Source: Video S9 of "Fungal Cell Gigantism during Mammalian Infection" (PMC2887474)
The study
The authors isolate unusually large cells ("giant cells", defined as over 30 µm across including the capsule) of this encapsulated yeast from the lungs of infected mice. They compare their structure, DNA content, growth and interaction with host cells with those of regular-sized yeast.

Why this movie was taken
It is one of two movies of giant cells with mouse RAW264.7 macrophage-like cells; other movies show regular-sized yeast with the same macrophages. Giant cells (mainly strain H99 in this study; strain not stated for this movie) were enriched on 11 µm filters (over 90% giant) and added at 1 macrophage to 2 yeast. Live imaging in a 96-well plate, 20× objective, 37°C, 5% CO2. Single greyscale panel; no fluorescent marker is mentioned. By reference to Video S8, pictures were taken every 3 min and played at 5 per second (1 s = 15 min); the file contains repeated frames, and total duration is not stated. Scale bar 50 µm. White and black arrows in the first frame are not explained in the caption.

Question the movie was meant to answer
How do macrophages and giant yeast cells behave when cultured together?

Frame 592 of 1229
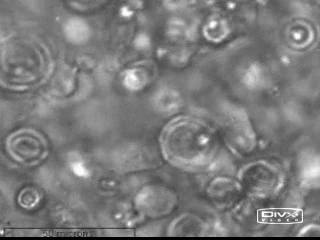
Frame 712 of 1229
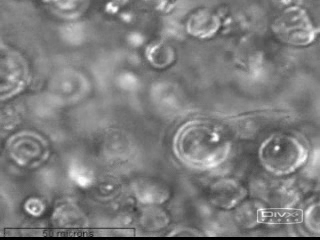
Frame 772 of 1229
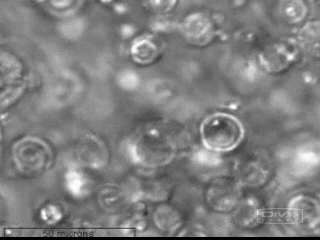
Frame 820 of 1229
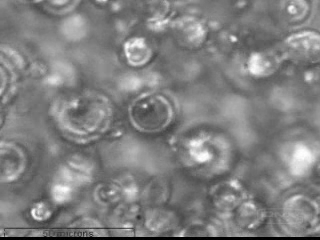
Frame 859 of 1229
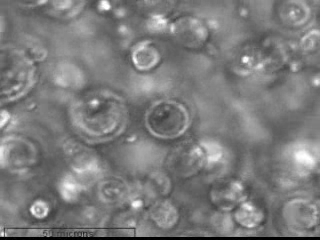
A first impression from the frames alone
Two large yeasts are hauled together and then reverse together. Between about 712 and 820 both yeasts travel tens of micrometres inward together. Their centres close from about 31 to 25-26 µm, and by 859 they back up together. The lower-left yeast moves much less over the first part and the blurred bright body near it stays nearly fixed, so uniform stage drift does not explain the travel. A strand at 700-712, then a sheet at 735-772, is seen between or over them. A macrophage moving prey it cannot swallow would be a distinct outcome from ignoring or engulfing it. Local flow may contribute, since some neighbours shift the same way at times.

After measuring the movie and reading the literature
Giant yeast pair with macrophage travels 60 µm
In one movie, one pair of yeasts too large to swallow, with a macrophage-like cell lying between them, moved about 55-60 µm together in about an hour while most of the field shifted about 5 µm; whether that cell did the pulling is untested, and about half of the later backward step was the whole field shifting.

The cause cannot be tested here: there is no giant-only liquid control, tracer or contraction block. What can be measured is the motion.

Between frames 694 and 832, about 69 minutes, one pair of large yeasts ran left by 55 and 62 µm. A second tracker, without seeds after the start, agrees. The rest of the field shifted about 5 µm, leaving 52 and 58 µm net; one of 55 off-pair points also moved over 20 µm, and its identity is unclear. In each half of the run, no off-pair point exceeded 10.5 µm. Field drift therefore does not explain the run.

Two parts of the original description change. The joint reversal to 868 is largely shared: after field subtraction only 4 and 7 µm remain of 7 and 10. And the yeasts were not newly brought together. They lay 28-35 µm apart from the first frame, with a macrophage-like cell between them, a trio the authors marked with arrows. Spacing dipped to about 25-27 µm during the run and returned to about 30 µm. G1's centre is good only to about 2 µm.

Macrophage traction is the best explanation, at about 55%. A thin edge stretches over the gap at 652-748 and shortens to an arc before the spacing falls. A dark veil travels with G1, which turns about 110° and partly back. Identity of the veil, attachment to both yeasts, and force are inference. Against it, the cell lay there for hours without a run, and another giant with a macrophage-like cell against it did not run.

Local flow remains possible, since neighbours may sit at other depths. Capsule contact may hold the pair at its spacing: Fig 1B shows two giants with touching capsules, and Fig 4 shows how far capsules extend. That would explain pairing, not motion.

The run involved 2 of 5 large yeasts followed by eye in this field, and did not recur in S8, where the giant mostly shares the field's drift, though tracking there is noisy.

The source paper reports adhesion without engulfment, with no transport. The nearest paper opened shows macrophages folding hyphae by actin and myosin. What is left as new is a single, well-measured event: two unswallowed giants travelling together beside a macrophage, driver unproven.

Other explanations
1. Stage or field drift. Excluded for the run (field about 5 µm); explains about half of the 832-868 reversal. S8 shows large shared drift.

2. Local flow at the pair's height: about 20%. For: G1 loses focus at 760-790, neighbours may be anchored or at other depths, one off-pair grid point also moved 21.5 µm. Against: a blurred large body beside the path stays put; no off-pair point exceeds 10.5 µm in either half of the run.

3. Capsule contact holding the pair: about 50% for the PAIRING, compatible with any driver. For: long-lived spacing near 30 µm that dips and recovers; Fig 1B shows two thick-capsuled giants in contact, and Fig 4 shows capsules well outside the cell wall. Against: capsule is not visible here and a cell fills the gap.

4. Pushing by an unseen cell or a large yeast shifting in depth: about 15%. A ringed blurred body becomes clear near the pair's former position from 796.

5. Tilt causing the apparent closing: possible at 760-790; less likely at 832, where both are in focus at about 26 µm.

6. Repeated or spliced frames: excluded for this window; motion is gradual over unique pictures.

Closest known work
Nearest opened: PMC8053999 (passages). Macrophages, including RAW264.7, fold Candida hyphae, needing actin and myosin II. Same: force on outsized fungus. Differs: hyphae are at least partly swallowed. Left as new: one event of two round giants, not swallowed, travelling together; force source untested.

PMC2887474 (source, opened in part): adhesion without engulfment; no transport, pairing or rotation reported.

PMC2887476 (opened at passages): titan cells resist phagocytosis; no transport in the passages returned.

Not opened, abstracts only: PMC8585483 (forces constricting a target); PMC11596049 (coupled bead clusters engulfed); PMC1988836 (transfer of swallowed yeast between macrophages).

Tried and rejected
My first version called the 832-868 step a joint reversal; field subtraction roughly halves it. Whole-field drift as cause of the run: rejected. Bright material as carrier: rejected, it stays behind. G2 rotation: unreliable, not used. G1-G2 correlation r=0.94: seeded, smooth tracks, y only 0.46, zero-lag peak, so it gives no leader and is not evidence of attachment. S8 automatic tracks are noisy (scores to 0.3); the giant's relative displacements of 14-18 µm in 54 min may include slips, so small hauling there is not ruled out. One hand seed failed. Ten searches found no paper on leukocytes dragging uneaten large targets; this does not prove absence.

